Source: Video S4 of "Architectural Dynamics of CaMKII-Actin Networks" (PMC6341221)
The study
The authors mix purified actin filaments with the kinase CaMKII, which can cross-link them, and use microscopy to study the networks and their response to calcium-calmodulin, crowding agents and myosin. They compare CaMKII species that differ in the length of the linker between kinase domain and central hub.

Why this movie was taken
It tests the short-linker C. elegans CaMKII (isoform d), since linker length might control calcium-calmodulin access. This is an in vitro assay without cells. Biotinylated actin filaments labelled with rhodamine-phalloidin (the bright signal) lie on streptavidin-coated glass and are viewed by epifluorescence; the CaMKII is not itself labelled. Left panel: actin plus CaMKII, after 30 min incubation. Right panel: after flow-in of 0.1 mM calcium and 1 µM calmodulin, within about 3 min. Scale bars 10 µm. Filaments were outlined and tracked with GMimPro software; the file ends with a graph of mean-square deviation (MSD) against time interval (dT) for the two conditions. No clock is printed; frame interval and playback speed are not stated.

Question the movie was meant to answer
Does calcium-calmodulin alter the arrangement or motion of actin filaments in a network made with short-linker CaMKII, and by how much?

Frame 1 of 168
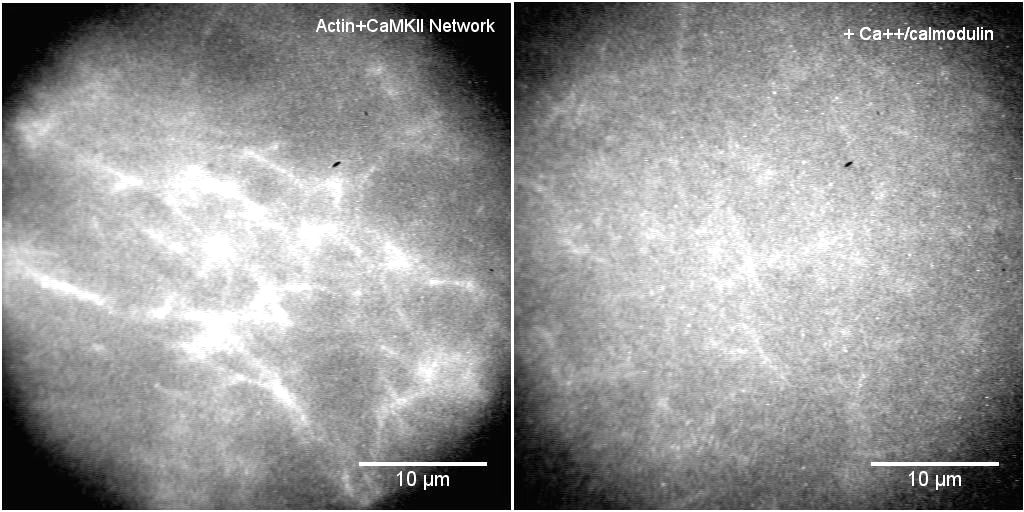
Purified actin filaments are being held together here by CaMKII, a holoenzyme, typically of about 12 subunits, whose kinase domains radiate from a central hub. Its many actin-binding sites let one holoenzyme grip several filaments and bundle them. In other work, activating the kinase abolishes its actin bundling (PMC4968397). A short linker, as in this C. elegans isoform, may pack the kinases against the hub and hinder calmodulin's access; an artificial linker-less CaMKII behaves that way, needing far more calcium-calmodulin (PMC5467236). The test is whether this network still loosens.

Before calcium-calmodulin, actin is gathered into thick, branching bundles several micrometres long that meet at dense nodes around filament-poor gaps. Rhodamine-phalloidin marks only actin, so CaMKII's place at these junctions is inferred. Biotin-streptavidin links should also pin parts of the network to the glass, limiting motion for reasons unrelated to CaMKII.

After calcium-calmodulin, roughly ten thin, faint filaments stand out from a diffuse haze, two of them crossing near the centre, with nothing like the thick nodes. That fits CaMKII releasing actin, with freed filaments probably drifting out of focus, but flow-in could also have washed bundles away. The panels share the same average brightness, so the display cannot tell how much actin was lost. The bundles' dissolution itself is not shown, and a single frame cannot reveal whether the remaining filaments move more freely.

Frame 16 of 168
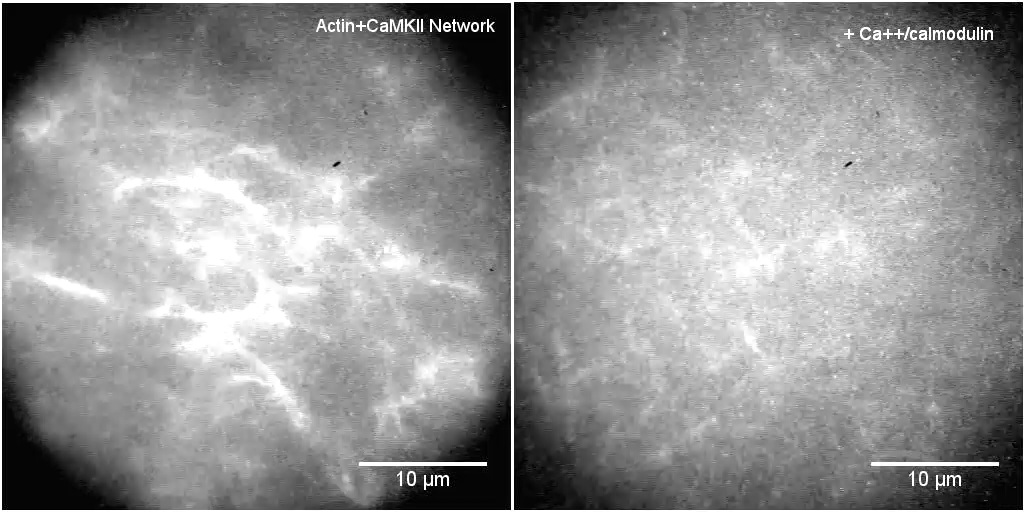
Before calcium-calmodulin, the actin network behaves as a connected, flexible solid. The main junctions and the thick bundle at its edge keep their places to within about 0.1 µm while segments between them flex, and one upper bundle now bows into a smooth arc, its free-looking end curling by about half a micrometre. No myosin is listed for this assay, so thermal bending is the likely driver. Thick bundles resist bending, and CaMKII cross-links together with biotin-streptavidin anchors probably limit how far they can travel.

After calcium-calmodulin, the thin filaments change shape and fade in and out between successive views. Two filaments cross at the centre: one arm, at first straight and upright, bends into a hook a few micrometres across and then relaxes towards a straight line, while the crossing itself stays near one spot. Below it, a strand of about 6-7 µm fades and comes back, ending as a short bright stretch. This suggests filaments swinging through the focal plane, as expected if CaMKII grips them less tightly, though thinner filaments would also fluctuate more simply because they are more flexible. A residual cross-link, a surface tether or a chance crossing could keep the central focus in place.

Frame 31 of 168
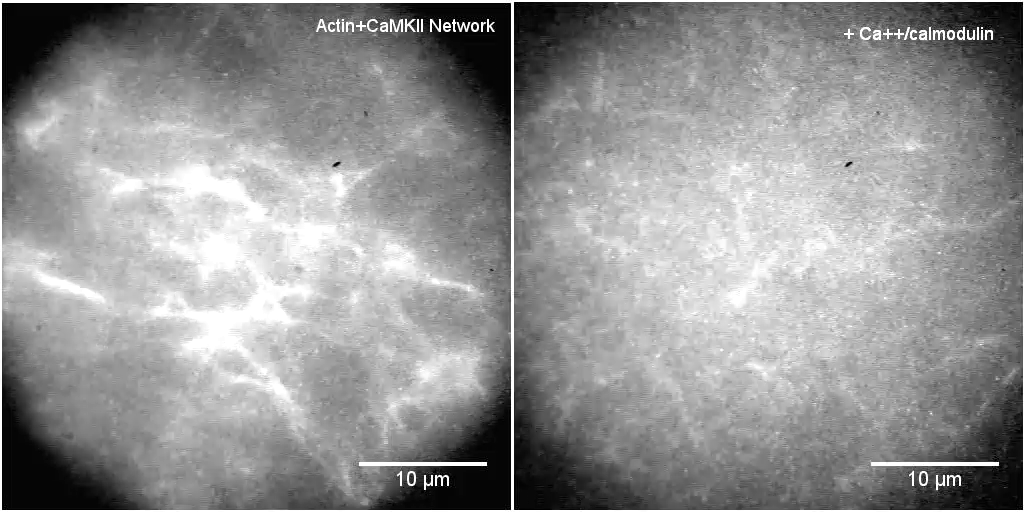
After calcium-calmodulin, some actin filaments still seem to be joined. The central focus persists as a thick strand, and a thin, curved filament meets it in a Y, fades and returns. For part of the interval the strand is seen to run on as a line of about 9 µm, so the short thick piece is probably the in-focus part of a longer filament. The strand steepens as its lower end moves about 2 µm while its upper end shifts much less, as expected for a filament held loosely near the junction and swinging through the focal plane. Unlabelled CaMKII cannot be told apart from a biotin-streptavidin anchor or a chance crossing. The strand below fades and returns flatter in nearly the same place, and to its side a filament of about 13 µm comes into line, then only its lower half stays visible. Release therefore looks extensive but perhaps incomplete.

Before calcium-calmodulin, the main nodes and edge bundle still stay put. The upper arc relaxes into an uneven, broken outline, and a fine strand links the upper-right node outward. The bowing thus looks like reversible thermal flexing within a network whose junctions hold, not progressive remodelling.

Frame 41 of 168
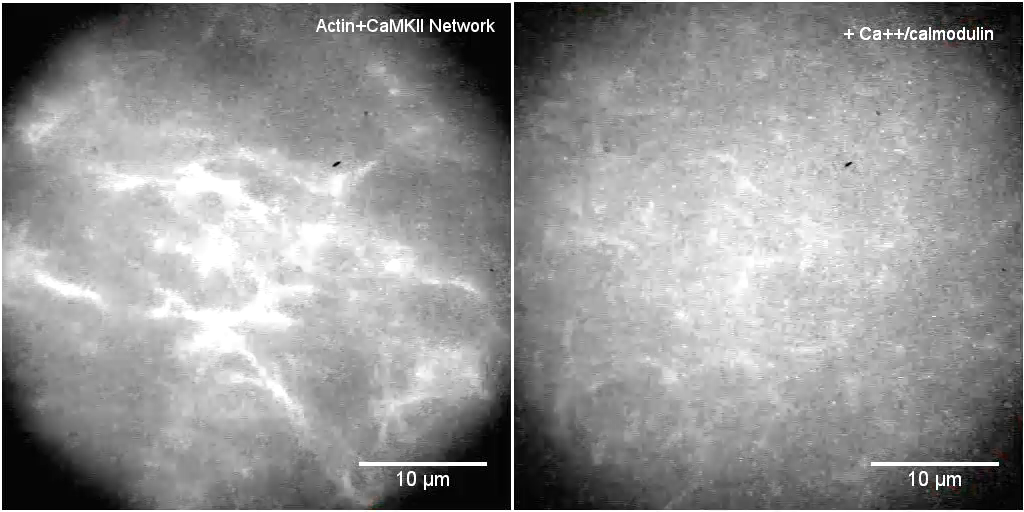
After calcium-calmodulin, even the best-defined actin structure proves mobile. The central strand and its thin branch still form a Y at first, then within a few frames the Y dissolves into a diffuse patch, reappears as a faint, more upright streak, and is now barely distinguishable from the haze. A strand pivoting or lifting out of focus around a loose attachment would look like this, as would late separation of its filaments; the epifluorescence haze cannot tell these apart. The streak's lower end stays within about half a micrometre until it fades, so at most one point of it may be anchored.

Before calcium-calmodulin, the main junctions and edge bundle survive the same interval. Only slender connections fluctuate: the strand leaving the upper-right node shortens and lengthens repeatedly, while the bundles around it hold. Cross-linking thus probably restrains the network's backbone while leaving its thin, sparsely linked filaments free to bend.

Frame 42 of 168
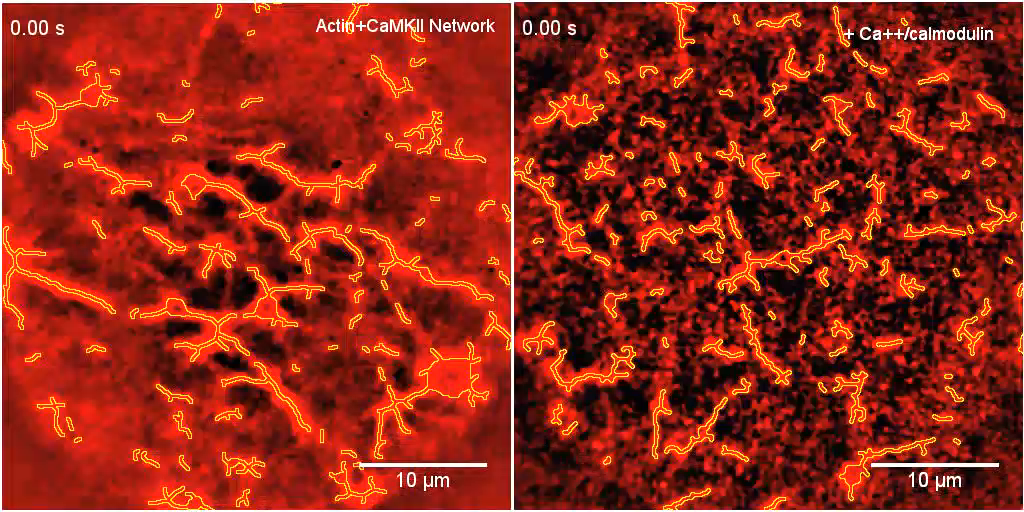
The actin has not reorganised in this step: the recording restarts at 0.00 s as a filtered version with GMimPro outlines, and the filaments match those of the first raw frames. Differences from the last raw frame are therefore not a response to calcium-calmodulin, and what follows is a second look at the same actin. Before calcium-calmodulin, the outlines follow the edge bundle and central junctions seen earlier, supporting a network built from long, branched bundles. The software breaks connected bundles into separate pieces, so gaps between outlines do not mean broken cross-links.

After calcium-calmodulin, many short, scattered segments are outlined, along with a few longer ones, including a branched central structure about 10 µm long where the two central filaments cross. Some actin thus remains filamentous and perhaps joined. This fits release from bundles rather than wholesale loss of actin, but many short outlines are probably amplified background grain. Their flicker could inflate apparent motion, so persistent segments will be the better test of mobility.

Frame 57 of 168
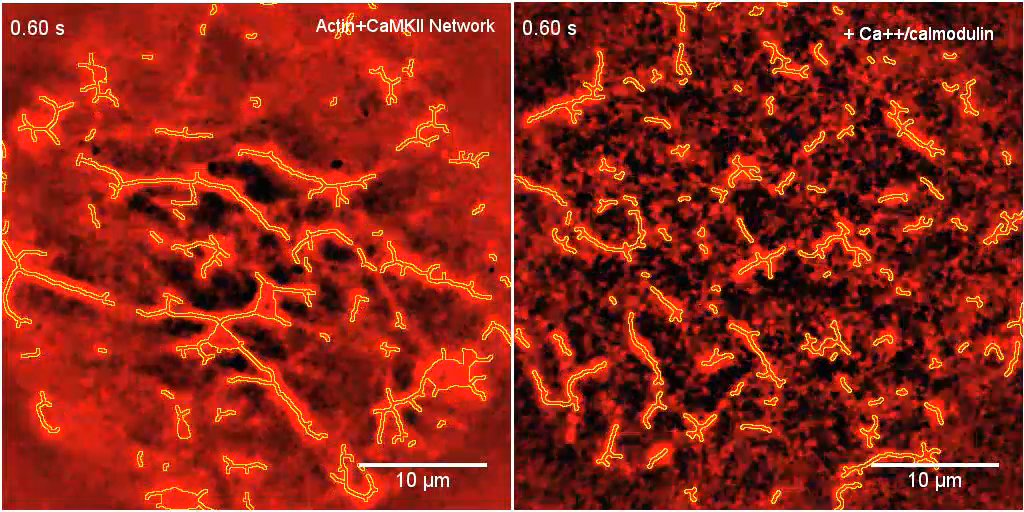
After calcium-calmodulin, actin filaments fluctuate within tenths of a second, yet some keep returning to the same places. Over 0.60 s, arms around the central focus appear as a long lateral branch and an upright one, then the upright arm curls into an arc, while the focus itself stays near one spot. This is the hooked arm already seen in the raw frames, now timed: it curls within about 0.4-0.56 s. A roughly 6 µm strand below keeps returning after fading, shifting by only about a micrometre; around 0.44-0.48 s a filament of about 10 µm lies obliquely against its lower end. A hooked filament nearby changes its angle. This fits thermal bending of thin filaments held at a few points, by surviving CaMKII cross-links or biotin-streptavidin. Most short outlines have no consistent successor, supporting grain as their source.

Before calcium-calmodulin, the network's backbone barely moves. The upper-left bundle's outline merges into one trace at the moment the raw bundle bowed into a continuous arc, so slight flexing contributes as well as segmentation; neither requires new cross-linking.

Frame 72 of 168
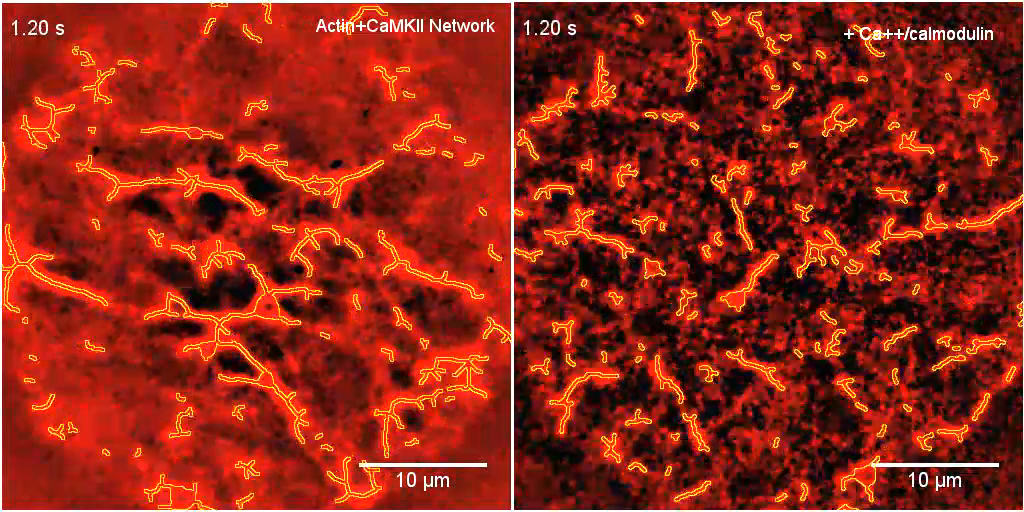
After calcium-calmodulin, at least two actin filaments move as if held at one point and free elsewhere. The roughly 6 µm strand below the central focus keeps its lower end within about a micrometre while its upper end drifts about 2 µm over 0.60 s, although it drops out of sight around 1.00 s, so it appears to pivot through the focal plane. At the focus, the central strand steepens as its lower end also moves about 2 µm. An arm reaches it around 0.88-0.92 s, detaches, vanishes only at about 1.08 s and is back by 1.12 s along nearly the same path. That suggests one filament dipping through focus rather than repeated unbinding and rebinding. To the lower left, a filament of about 13 µm comes into line across 1.08-1.16 s, then its upper half is lost while the lower half remains. Residual CaMKII or biotin-streptavidin could provide the holds.

Before calcium-calmodulin, the central junctions and edge bundle barely shift. The upper-left outline splits and rejoins as its thin middle stretch dims and brightens, without remodelling. The network still looks more tightly restrained, as dense cross-linking would predict, though thicker bundles also resist bending.

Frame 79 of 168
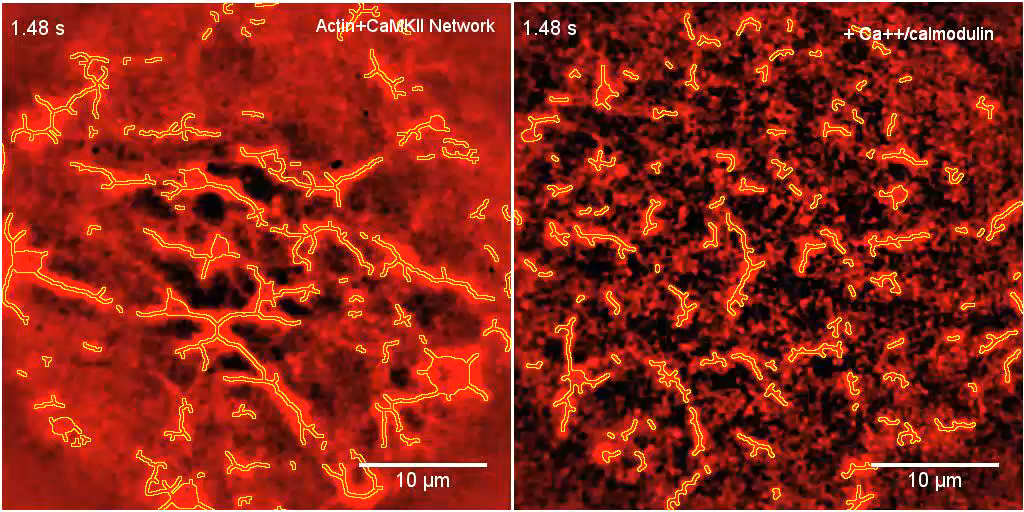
After calcium-calmodulin, the actin strand at the central focus and its upper arm still move together. They lie apart at 1.20 s, meet end to end by 1.28 s, separate briefly around 1.40 s, and form one bent line about 8-9 µm long again at 1.48 s. The elbow changes little throughout, so the brief gaps are better explained by dim actin dropping below the detection threshold than by links breaking and reforming; the raw views of this moment likewise dim to a patch and recover. Those views also show a second arm making a Y near 1.32 s, which the outlines miss. Actin is stiff, with a persistence length of roughly 10 µm or more (PMC3989245), so such a sharp, recurring bend suggests two filaments crossing or joined, or one held by surface anchors, rather than free thermal bending. Residual CaMKII could be the joint, but this cannot be tested here.

Toward the lower left, the hooked filament gives way to an upright one of about 9 µm by 1.40 s. An upright filament of similar length stood there at about 0.7-0.9 s, so this is probably the same actin swinging back and forth about a hold.

Before calcium-calmodulin, the backbone bundles again hold their positions, while new loops around bright nodes reflect changing outlines, not remodelling.

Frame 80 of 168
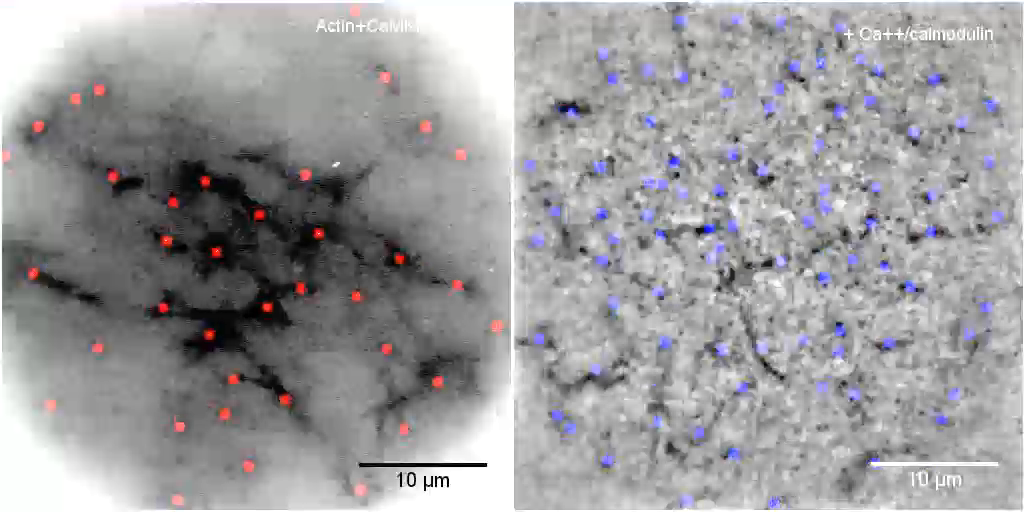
The actin has not visibly remodelled here: the movie switches to inverted contrast, with dark actin and point markers on the tracked objects. The filaments match the view at about 0.08 s, so this is a third pass through the same recording, and differences from the 1.48 s view are not a response.

Before calcium-calmodulin, many markers sit on the thick bundles and junctions where CaMKII probably cross-links actin, so their motion should report how firmly the network is held. A few lie over haze with little distinct actin.

After calcium-calmodulin, markers are more than twice as numerous, about 85 against 36, and scattered mostly over grain. A thin, smoothly curved filament several micrometres long below the centre has almost none along its length, so the tracks may represent clear filaments poorly. If CaMKII has released actin, mean-square deviation should keep rising with time interval, whereas tethered filaments should level off. Position error alone mainly adds a constant offset, but markers jumping between grains or changing outlines could mimic mobility.

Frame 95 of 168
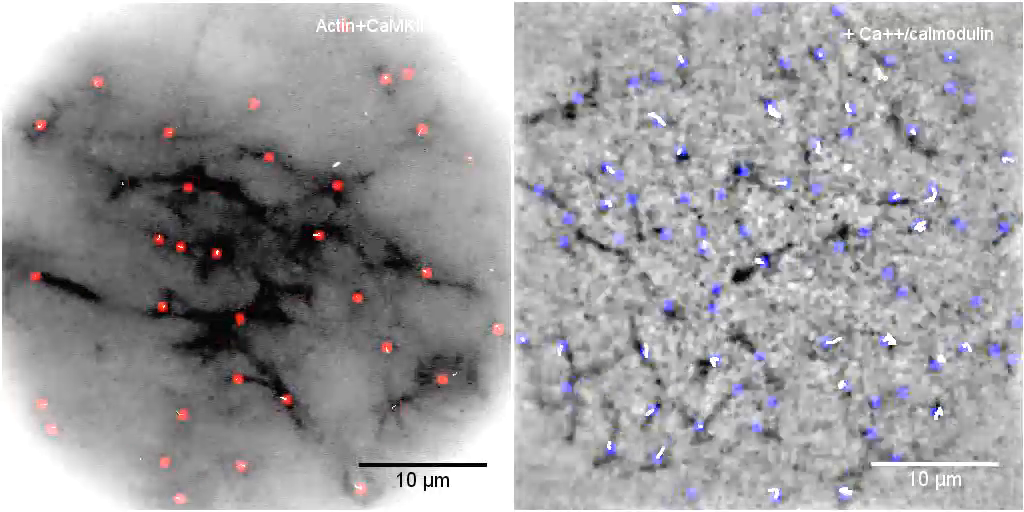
After calcium-calmodulin, actin filaments wander locally rather than drifting off together. Most visible tracks span about half a micrometre to just over one and many fold back into compact knots, as expected for thermally driven filaments held at some points, although markers hopping between grains could draw the same shape. The central strand cannot settle this: its marker stays within about a micrometre for part of the interval, but one track ends and another begins beside it as the strand changes outline, so its short track does not show a lasting hold. Below it, the curved filament of about 7 µm shortens, fades, then returns nearby as a short strand at changing angles, probably by moving through focus. These are the same movements already seen in the raw and outlined views, not new ones.

Before calcium-calmodulin, markers on the backbone bundles leave tracks barely larger than themselves, consistent with dense cross-linking, thicker bundles and surface anchoring restraining motion. Near the lower junction, a marker disappears and another takes over a couple of micrometres away while the actin stays put, so this is reassignment rather than movement.

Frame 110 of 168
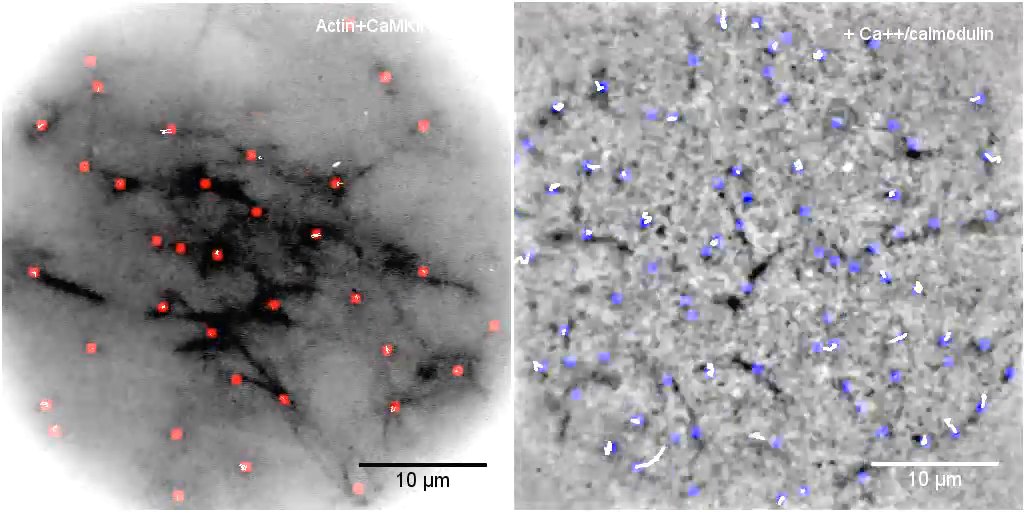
After calcium-calmodulin, the central actin strand swings rather than drifting as a whole. Its thick lower end shifts about 2 µm, mostly in one direction, while its upper end moves less, so the strand steepens as if turning about an attachment near the top; this is the steepening already seen in the outlined clip, so it adds no separate instance. An arm joins it there partway through, then loses visible continuity. To the left, another filament keeps one end within about a micrometre while its other end swings and extends to about 7 µm. Residual CaMKII or biotin-streptavidin could make these contacts. A filament of about 12-13 µm comes into line only briefly, carrying several markers at once, and then keeps only its lower half in view, probably as it tilts through focus. One filament can thus feed several short tracks. One track lengthens to 2-3 µm with little folding, but no clear actin lies beneath it.

Before calcium-calmodulin, the junctions and edge bundle hold. Markers hop along the lower junction over stationary actin, so tracking can miss how stable this network is.

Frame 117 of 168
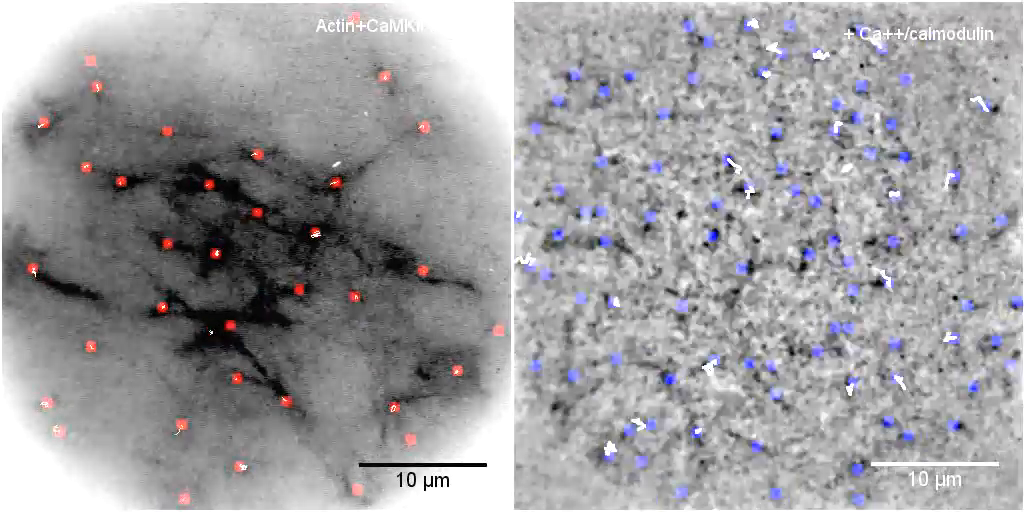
After calcium-calmodulin, the central actin seems to be held near its lower end while its upper arms wander. That end stays within about half a micrometre for most of the interval while the oblique upper arm gives way to a more upright one, through swinging or loss of focus. The whole strand then breaks into dark patches and almost vanishes. This is the same fading that ended the raw clip, so it is one event seen again. It weakens my earlier idea of an attachment near the top: the relatively still part has changed, so any hold is either loose or only apparent. Thin actin moving through focus probably explains the fading better than severing or depolymerisation, especially since phalloidin stabilises filaments. Above it, one track extends about a micrometre with little folding, starting over a short dark strand, so it may report real actin movement.

Before calcium-calmodulin, the backbone bundles and edge bundle still hold. Only the slender extension from the lower junction dims, while its thick base persists, consistent with cross-linking and bundle stiffness restraining the network.

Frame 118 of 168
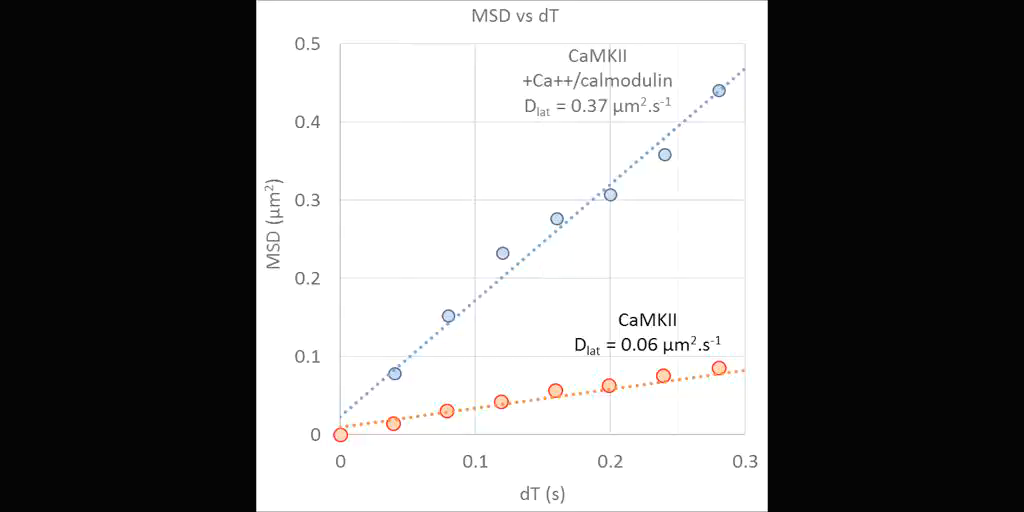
Calcium-calmodulin raises the apparent mobility of tracked actin about sixfold: the lateral diffusion coefficient goes from 0.06 to 0.37 µm²/s. By 0.28 s, MSD reaches about 0.44 µm² versus 0.085 µm², or typical displacements of roughly 0.66 and 0.29 µm. A free actin filament several micrometres long should diffuse in water at a few tenths of a µm²/s, so the higher value fits filaments largely released from CaMKII bundles. The short linker therefore probably does not block calmodulin's access, though it might slow or limit it.

Neither curve clearly levels off, so the plateau I proposed as a sign of tethering does not separate the conditions in this short window. For the CaMKII network that steady rise is at odds with the images: its bundles and junctions, followed directly, wander only enough for an MSD of about 0.003-0.02 µm² at 0.28 s. Markers jumping along still actin probably supply most of the network's 0.06 µm²/s. After calcium-calmodulin most markers last only two or three frames and many lie on grain, so jumps may inflate that slope too. The small fitted intercepts argue against constant position error as the main cause. The direction of change is firmer than the ratio. No error bars are shown, and thinner filaments or washout could contribute to the difference.

